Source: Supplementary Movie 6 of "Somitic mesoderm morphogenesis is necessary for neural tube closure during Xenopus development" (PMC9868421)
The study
The authors use live imaging and targeted morpholino knockdown in Xenopus laevis embryos to test how the neural plate and the somitic mesoderm beneath it affect each other during neural tube closure. Wee2 morpholino, injected on one side, is used to disturb the somitic mesoderm.

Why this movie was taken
It is the control in a close-up comparison of neural plate cells above normal and above Wee2-morphant somitic mesoderm. It shows control neuroepithelial cells in a living neurula-stage embryo expressing Utrophin-GFP, a live F-actin marker. Single panel, confocal, greyscale; the frames look inverted, so darker probably means more F-actin. Frames are 30 s apart; 155 frames, so about 77 min if none were dropped. No clock or scale bar is visible in the first and last frames.

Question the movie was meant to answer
How do F-actin at the apical surface and apical cell area behave over time in control neuroepithelial cells, and are they related?

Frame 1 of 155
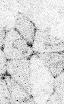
These are neuroepithelial cells of a *Xenopus* neural plate, resting on normal somitic mesoderm that lies out of view. Each cell carries F-actin in a belt along its apical junctions and in a meshwork across its free apical surface. In other constricting epithelia myosin II contracts these networks, and earlier *Xenopus* neural plate work reports pulsed contraction of the apical actin network (cited in PMC9340557); junctions transmit the pull to neighbours. If the smaller area is retained between pulses, cells become wedge-shaped and help the plate bend and close. Utrophin-GFP binds F-actin, so its signal reports filament accumulation, not myosin activity or tension. This control asks whether apical actin rises as apical area falls, as a baseline for cells above Wee2-morphant mesoderm.

At the start, the cells have broad apical faces outlined by patchy F-actin. Utrophin-GFP is concentrated along some borders and most strongly in clumps at or near cell corners, where several junctions meet and tension could be gathered. Most apical faces hold only a faint, grainy signal, so no cell shows a dense medial network yet. One large cell is as blank as the unlabelled area beyond the outlined cells, so it probably lacks reporter, as expected in a mosaic embryo, and its own actin cannot be judged. A single frame cannot show whether any cell is constricting.

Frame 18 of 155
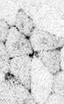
The uppermost outlined cell begins to shrink apically over these roughly 8 minutes, losing perhaps a sixth of its face. Its lower corner, marked by a dense F-actin clump, retreats steadily toward the cell body. As that corner withdraws, the junction between the two cells below it lengthens by about two-thirds, and by now it is a thin, straight Utrophin-GFP line. The cell left of the signal-poor one contracts along one side at the same time: its lower border shortens by about a fifth.

F-actin meanwhile builds up at the junctions. A short, F-actin-rich border above the signal-poor cell thickens and draws together, so the central cell, the wedge-shaped cell and their neighbours are being gathered toward one crowded vertex. Medial actin behaves differently, with a patch appearing in the wedge-shaped cell early and fading within minutes, and a weaker one later in the central cell. These resemble the actomyosin pulses of other constricting epithelia, but myosin is not seen here, and neither patch is clearly followed by a large contraction. The signal-poor cell stays broad.

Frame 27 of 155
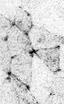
The cell left of the signal-poor one keeps contracting along its lower border. Over about 4.5 minutes the loose F-actin at that border's outer corner condenses into a compact vertex. The border straightens into a dense, partly doubled line and shortens by about an eighth more, and the cell's face shrinks by roughly a tenth. This would fit a junctional cable tightening, although Utrophin-GFP cannot show tension. The signal-poor cell does not shrink.

The F-actin-rich border above the signal-poor cell has now drawn into a compact hub, where the central cell, the cell above the wedge, the wedge and the cells beside it crowd together like a rosette. In the *Xenopus* neural plate, shrinking junctions make such rosettes during neighbour exchange (PMC6115189). The thin junction below the uppermost cell behaves oppositely: it loses its sharp F-actin line midway, recovers only a diffuse one, and keeps lengthening.

Medial actin rises in the wedge-shaped cell, weakly at first, then as a coarse meshwork by the end. Its area has barely changed, so whether constriction follows is open. The uppermost cell's shrinkage has slowed; much of its latest displacement is shared with its neighbours.

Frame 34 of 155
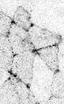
The uppermost cell resumes apical shrinkage after its earlier slowdown. F-actin first spreads broadly just inside its lower right side, and within about a minute the lower corner retreats; the signal then gathers into a compact vertex on that side. Its lower left border loses its sharp Utrophin-GFP line as this happens. The order suggests a brief actomyosin pulse, with a junction being remodelled rather than uniformly tightened. The central cell extends into the vacated space while its outer left side moves inward, so it changes shape with little net loss of area.

The wedge-shaped cell's medial meshwork persists for about a minute, then fades. F-actin on its upper border meanwhile becomes denser and more continuous, and that border shortens by roughly a tenth. Overall area falls only slightly, so this pulse is at most weakly productive.

The cell left of the signal-poor one stalls: F-actin in its lower border's doubled line gathers toward the outer end, without further shortening. The signal-poor cell stays broad.

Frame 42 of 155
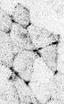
Actin pulses continue over these 4 minutes, but they reshape the cells more than they shrink them. The uppermost cell shows a brief medial Utrophin-GFP rise early on; as it fades, its lower left border regains the sharp F-actin line it had lost and joins the dense lower right vertex. The cell shifts with its neighbours at nearly constant area, so junctional actin has been rebuilt without a clear further contraction.

In the cell above the wedge-shaped one, a coarse medial patch appears, drifts toward the outer border and fades within about 2 minutes. Its short outer side then draws in slightly, a weakly productive pulse at best. Their shared border loads F-actin at both ends and thins midway without shortening, so its earlier shortening has not continued.

The cell left of the signal-poor one rounds off its upper outer corner, and its lower border condenses into a continuous cable, shortening slightly. Cortical tension could explain this. The central cell gathers a medial patch whose outcome is still open.

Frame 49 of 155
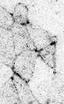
The wedge-shaped cell now gives the clearest productive pulse so far. Medial F-actin appears beside its inner upper corner, forms a loose ring and then a compact patch over about 2 minutes. As the patch forms and loosens into a meshwork, the upper border shortens by roughly a sixth, and the face loses perhaps a fifth of its area. The border with the signal-poor cell gains a sharp Utrophin-GFP line, as if medial contraction were followed by junctional reinforcement. Myosin is unseen, so that coupling is inferred.

The uppermost cell also resumes shrinking, narrowing as its lower corner retreats. Its lower left line breaks down again while F-actin gathers at the lower right; a medial patch appears only late, so it cannot have started this shrinkage. The thin junction below lengthens again.

The central cell's medial patch disperses within a minute without a clear loss of area. Medial actin therefore precedes constriction in some cells, but does not guarantee it.

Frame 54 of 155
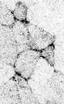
The wedge-shaped cell's pulse continues and gives its largest apical loss so far, perhaps a third in 2.5 minutes. A new medial F-actin patch forms beside the inner upper corner, lasts about 1.5 minutes, then loosens into a meshwork while its corners draw inward. Utrophin-GFP thickens along the borders by the end, again suggesting that junctions secure a medial contraction, though tension and myosin are unseen.

The cells also change neighbours. The wedge's lower tip pulls away from the labelled cell beneath it, and within about two minutes a blank gap separates them, so the signal-poor cell has probably met unlabelled tissue outside the wedge. At the wedge's other end the crowded vertex starts to resolve: the cell above the wedge and the cell left of the signal-poor one gain a short, F-actin-rich shared border, parting the central cell from the wedge, as when a rosette opens (PMC6115189).

Lower down, the doubled cable shortens by about a quarter without a medial patch, so junctional contraction can act alone. The uppermost cell rebuilds its lower left line as its late medial patch fades, and shrinks by perhaps a sixth. The signal-poor cell stays broad.

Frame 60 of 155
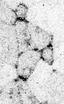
The uppermost cell now contracts with the expected order. Medial F-actin fills its face within about a minute, gathers into a compact patch and then clears, while the outline shrinks by roughly a quarter. Utrophin-GFP then remains as a ring of junctional actin with a dense lower border, as if the smaller area were being held after the pulse.

The wedge-shaped cell's meshwork also peaks early and clears. Its upper border shortens and its lower tip retracts, but its border with the cell to its left lengthens, so the cell rounds up with little further loss of area. In that left-hand cell, the lower cable shortens by almost half, the base narrows, and a medial ring appears beside it only in the last minute. Junctional shortening again comes first.

The central cell begins a productive spell: two medial patches rise over about two minutes, and its face narrows by perhaps a sixth. The new border between the cell above the wedge and the left-hand cell thins midway but stays continuous, holding the central cell apart from the wedge, so the neighbour exchange is being kept rather than reversed.

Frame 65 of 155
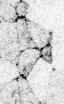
The uppermost cell is now mainly holding the smaller area it gained earlier. It fires another medial F-actin pulse, which fills its face within about a minute and clears by the end, yet its outline hardly shrinks. Its lower border stays dense and shortens slightly. That supports junctional actin as a ratchet, though myosin and tension remain unseen.

In the cell left of the signal-poor one, the lower cable gathers into a compact vertex and the base tapers. The medial ring beside it loosens, then returns as a coarse meshwork confined to the lower third, so contraction appears polarised within one apical face. The signal-poor neighbour again stays broad.

The wedge-shaped cell refills with medial Utrophin-GFP only in the last minute, as its area just begins to fall; how far it constricts is open. Its border with the left-hand cell fades, then sharpens. The central cell's medial patch condenses and disperses within about a minute while its face narrows by roughly a tenth, so its losses are small but adding up. The new border beside the wedge persists as an F-actin line without growing much.

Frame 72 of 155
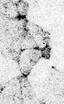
The wedge-shaped cell answers the question left open: its refilled apex does constrict. Medial F-actin thickens over the first minute or so as the lower tip draws in. Within about two minutes the face has lost perhaps a quarter of its area, and it then shrinks little more. Unlike earlier patches, this dense meshwork persists to the end, so actin may be both accumulating and becoming crowded into a smaller apex. Either would darken Utrophin-GFP.

In the cell to its left, the medial actin confined to the lower third compacts early, then disperses as the base narrows to a cup-shaped vertex. Weaker signal later appears higher, beside the signal-poor cell, which remains broad.

The uppermost cell again clears and refills medially while its lower border thickens, but its upper end is leaving view, so its area can no longer be followed. Below it, the central cell's upper patch forms, weakens and re-forms, ending as a streak connected to that border, and the face narrows by roughly another tenth. The new border between the cell above the wedge and the left-hand cell remains continuous and slightly longer.

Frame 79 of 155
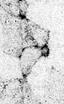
The wedge-shaped cell has moved from constricting to holding. Its dense medial meshwork thins over about 3.5 minutes, leaving a thick junctional F-actin ring, and the face shrinks slightly rather than re-expanding. The clearing in a still-small apex argues that last interval's dense signal was not just crowding; much of that medial actin probably disassembled or moved to the junctions.

The central cell now has the most active medial actin, and it is constricting. Its upper patch broadens, shifts downward, and by about 2.5 minutes forms a band along the border with the cell above the wedge, ending as a loose swirl near the band's lower end. This could be cortical flow or successive assembly at new sites. Meanwhile its outer border moves inward and the face loses perhaps a fifth of its area.

In the cell left of the signal-poor one, a brief medial rise beside the wedge clears, the base tapers to a compact vertex, and F-actin builds into an arc around the upper outer corner. The uppermost cell's lower border also compacts and shortens. The new border beside the wedge lengthens, as the neighbour exchange proceeds.

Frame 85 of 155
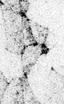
The central cell keeps constricting, and its remaining narrow apex loads with F-actin. Over 3 minutes its swirl breaks into a meshwork, shifts along the border with the cell above the wedge, then condenses over the last minute into a dense, straighter line ending in a strong vertex. The face loses perhaps another sixth, and it is now so narrow that medial and junctional actin are hard to tell apart; crowding alone would darken it. The cell above the wedge narrows modestly; its own medial F-actin rises midway and partly fades as its outer border sharpens.

The wedge-shaped cell reloads medially, its ring filling over the last minute or so while the apex shrinks only slightly. Holding is therefore not a final state: the medial network can re-form in an already small apex.

In the cell left of the signal-poor one, actin gathers above the lower vertex, then stretches and loosens as the base narrows to a neck, indenting beside its broad signal-poor neighbour. The upper border also shortens modestly. The uppermost cell pulses again, but its area cannot be judged because it is partly out of view.

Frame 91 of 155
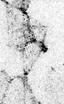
The central cell is still pulsing and narrowing beside its border with the cell above the wedge. That border first becomes more continuous along its upper part, then F-actin loosens beside it, condenses into a patch, spreads and condenses again within about 2 minutes, and ends as a thin line above with a loose meshwork at its lower end. Repeated assembly at one site could explain this. The face loses perhaps a quarter more, leaving a slim strip; the large labelled cell on its outer side is a separate neighbour and stays broad with faint actin.

The wedge-shaped cell narrows further while staying filled with Utrophin-GFP, perhaps losing a fifth of its apex, so the reloaded network appears productive again, though crowding may add signal.

In the cell left of the signal-poor one, actin above the neck disperses within a minute, and the indentation straightens into a taut-looking border, suggesting that local pull has eased. Its lower vertex starts to split from the cells below, with the F-actin between them thinning, while patchy actin there resolves into thin junctional lines. The new border between this cell and the one above the wedge reaches its greatest length so far.

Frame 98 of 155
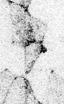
The cells left of and below the signal-poor cell now come apart apically. The dense lower vertex of the cell left of the signal-poor one disperses, and over about 3 minutes a gap opens between its tip and the cells beneath, becoming as blank as the unlabelled tissue. The simplest reading is another neighbour exchange, with unlabelled cells on either side meeting in the gap, although a labelled link without actin cannot be excluded. Meanwhile F-actin gathers along this cell's neck and strengthens into a thick upper cable. Below the gap, the narrow cell's tip fills with meshwork.

The central cell, now a slim strip, pulses again: F-actin spreads into a coarse meshwork, condenses into a spot by about 2.5 minutes, then loosens into a streak, with little further loss of area. Constriction appears instead in its outer neighbour, the large labelled cell on its other side, whose free edge moves inward so that the apex narrows by perhaps a sixth as patchy medial actin appears.

The wedge-shaped cell stays small and dense. The uppermost cell's medial actin peaks and clears, and its lower border thins.

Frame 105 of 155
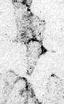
Constriction is now clear in the central cell's outer neighbour. Its free edge moves inward through most of this 3.5 minutes, narrowing the apex by perhaps a quarter, while coarse medial F-actin builds over its base and ends as a loose swirl. The central cell itself also shrinks further, to less than a fifth of its starting face; F-actin condenses within the strip, stretches along it, then breaks up. Neighbouring apices are therefore constricting one after another and side by side.

The uppermost cell withdraws, and the junction below it becomes beaded. In the cell left of the signal-poor one, a medial rise beside the wedge clears while the upper cable smooths into a shorter arch. F-actin thins along its neck and the tip blunts, and the gap to the cells below stays open.

The wedge-shaped cell is reduced to a dense triangle, under a tenth of its early face. A faint F-actin strand runs from its outer vertex into unlabelled territory; it may mark a junction between two unlabelled cells or a tether. The cell below the signal-poor one gathers F-actin at its corner, which shifts away from the wedge.

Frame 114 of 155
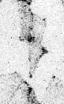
The central cell's outer neighbour keeps constricting: its free edge moves further inward over these 4.5 minutes while the border with the cell above the wedge stays nearly in place, so this cell and the collapsed central strip together narrow by perhaps a quarter. The border between the two is no longer distinct. Medial F-actin is dense near the neighbour's base for the first couple of minutes, then thins as the base shortens and its outer corner gains a compact actin clump. The smaller width is kept as the medial signal falls, which again fits pulses whose gains are held.

In the cell left of the signal-poor one, the upper cable collapses toward the central strip. Utrophin-GFP fades first from the cable's wedge-side arm, and by the end a dense vertex sits where the strip meets its neighbours. Contraction along the cable or loss of filaments from one arm could both do this. Its tip regains a compact actin spot, and the flank facing the signal-poor cell straightens, so the lower end tapers again after blunting.

The wedge remains a small dense triangle, and its border with this cell can no longer be followed.

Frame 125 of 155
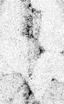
Constriction now spreads to the cell above the wedge. Over 5.5 minutes that cell's outer border moves steadily toward the collapsed central strip, faster once medial F-actin fills its face about midway. Its apex narrows by perhaps a third but extends upward, so the area loss is smaller. Its upper border ends denser, which could help hold the new shape.

The outer neighbour and the strip also narrow a little more, together by perhaps a sixth. The dense vertex at their base loosens within a minute, and a compact spot at the outer corner appears and vanishes as that corner draws in. A coarse medial meshwork then builds, so actin rises again in an already narrower apex; crowding may add signal.

The cell left of the signal-poor one loses its sharp flank and tip spot without clearly widening. The wedge's outer vertex stays dense and shifts slightly inward. In the narrow cell below, patchy actin becomes a continuous border cable.

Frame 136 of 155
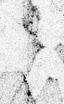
Constriction stalls in the central cell's outer neighbour, whose free edge stops moving inward, so its width and that of the collapsed strip beside it barely change over these 5.5 minutes. Their base tilts upward as F-actin strengthens there into an oblique line, so they are mainly reshaping. The cell above the wedge clears medially in its lower half while its outer border draws in slightly, again keeping a narrow apex as medial actin falls.

Medial actin activity moves to the region of the wedge, where meshwork spreads beside the dense outer vertex within a few minutes and the vertex is drawn upward. Because no border separates the tiny wedge from the cell to its left, either cell may hold this meshwork, and its area change cannot be read. The flank facing the signal-poor cell regains a sharp Utrophin-GFP line, rebuilding that junction.

An actin-filled labelled cell now approaches the wedge's vertex across unlabelled territory, closing the gap by about a third. That territory may include more than the original signal-poor cell, so passive compression and active contraction cannot be told apart. Below, patchy actin resolves into a denser cable and a branching junction.

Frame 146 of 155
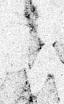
Constriction resumes in the cell above the wedge and the central cell's outer neighbour, with the collapsed strip between them. Medial F-actin fills their faces within about 1.5 minutes. Their combined width then falls by roughly a fifth over the 5 minutes, and their lower end tapers into a neck as the outer neighbour's corner moves upward. By the end Utrophin-GFP is gathered into coarse clumps nearer the borders, consistent with another pulse whose gain is held.

The region of the wedge does the opposite. Its medial meshwork clears over about 3 minutes, leaving a dense outer vertex and short junctional arms, while its upper outer border lengthens by about a quarter. It may be relaxing, or being stretched as its neighbours withdraw.

The gap between the wedge's vertex and the actin-filled labelled cell narrows by about another quarter, as that cell's corner condenses into a compact spot. The lower left border of the unlabelled territory lengthens as the F-actin cable there breaks into patches, suggesting junctional remodelling under pull, though tension is unseen. The labelled cell below gathers its two tip spots into one compact cap.

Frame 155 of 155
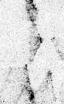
The cell above the wedge and the outer neighbour finish with another directional contraction. Their medial F-actin condenses at the shared lower neck within half a minute, strings out and largely clears by about 2.5 minutes. That end withdraws farther than the wedge's vertex for the first two minutes, then stops. They now run out of view, so total area loss cannot be judged.

The wedge's upper outer border lengthens during that withdrawal and not afterwards, which favours stretch by the withdrawing cells over simple relaxation. Medial meshwork returns late in the wedge and the cell to its left, whose tip briefly gathers a compact F-actin spot and draws up; the flank facing the signal-poor territory shortens by roughly a tenth.

Below, the broken cable reassembles midway, then loosens, without shortening. The unlabelled gap stops narrowing as the neighbouring labelled cell's corner loses actin.

Across the movie, medial F-actin often accompanies constriction, and smaller apices often outlast it, but actin alone does not predict shrinkage: junctional remodelling, changes of neighbour and the pull of nearby cells probably help decide the outcome.

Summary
The neuroepithelial cells reduce their apical faces unevenly, by local, repeated episodes, and change neighbours as they do so. Medial F-actin meshworks appear and clear within minutes, while junctional F-actin strengthens, breaks and re-forms. By analogy with other epithelia, myosin probably contracts these networks and junctions retain the gain, but neither myosin nor tension is visible here.

The cells begin broad, with patchy borders. The uppermost cell shrinks first (0–8.5 min), and a medial pulse shrinks it again at about 27–30 min, before its top leaves view. The wedge-shaped cell constricts from about 20 to 36 min, then holds and closes further, to under a tenth of its early face. Its left neighbour shortens a lower cable from the start and tapers. The central cell narrows steadily from about 27 to 52 min, to less than a fifth of its first area. Its outer neighbour follows at about 45–62 min, and the cell above the wedge narrows fastest at about 58–62 min. After a pause, these contract again from about 67 min. A crowded vertex opens into a new border from about 26 min. The wedge's tip parts from the cell below at about 25 min, and its left neighbour's tip does so at about 46–49 min.

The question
The movie answers this partly. Apical F-actin is dynamic, and several cells become both smaller and richer in actin: compare the wedge-shaped cell in frames 1, 49, 79 and 105. Frames 54–60 and 65–72 link medial actin rises to constriction, and frames 72–79 show the small apex persisting as medial signal falls. The relationship is loose, however. Frames 60–65 show a pulse in the uppermost cell with little shrinkage, and frames 49–60 show a cable shortening before medial actin appears. Crowding matters: in the wedge over frames 42–54, and in the central cell over frames 72–92, mean medial signal rises roughly as fast as area falls, so total signal hardly changes. The wedge's clearing at near-constant area (frames 54–62) and reloading (frames 62–68) are harder to explain that way. Areas are rough traces of small cells. In the companion movie over Wee2-morphant mesoderm, medial patches also appear, but two hand-traced cells lose no more than about a fifth of their faces over 50 min. Correlation is supported; causation, and the effect of mesoderm, are not tested here.

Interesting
Constriction passes between adjacent cells, from the central cell to its outer neighbour and then the cell above the wedge (frames 54–125), leaving a narrow labelled chain. Mechanical triggering, a shared signal or chance could do this. I am confident of the narrowing and its order, but not of its cause or body axis. Tracking every cell with a membrane marker and known orientation would separate these.

Constriction and neighbour exchange occur together (frames 1–105): an actin-rich border collapses into a hub and a new border grows between the cell above the wedge and the left-hand cell. Junction-shrinking rosettes are known in the *Xenopus* neural plate (PMC6115189). I am fairly sure of the new border, less sure of the two tip separations, because the gaps are unlabelled. A uniform membrane marker would settle it.

The signal-poor cell stays broad while labelled neighbours shrink. Earlier *Xenopus* work found that expanded cells can be passively deformed by constricting neighbours (PMC10733383). Here it probably lacks reporter, so its own actin is unknown, and later the blank territory may hold several cells. I have low confidence in passivity. Laser cuts at its borders and a second actin reporter would help; varying the Utrophin-GFP dose would check whether the reporter itself alters constriction.

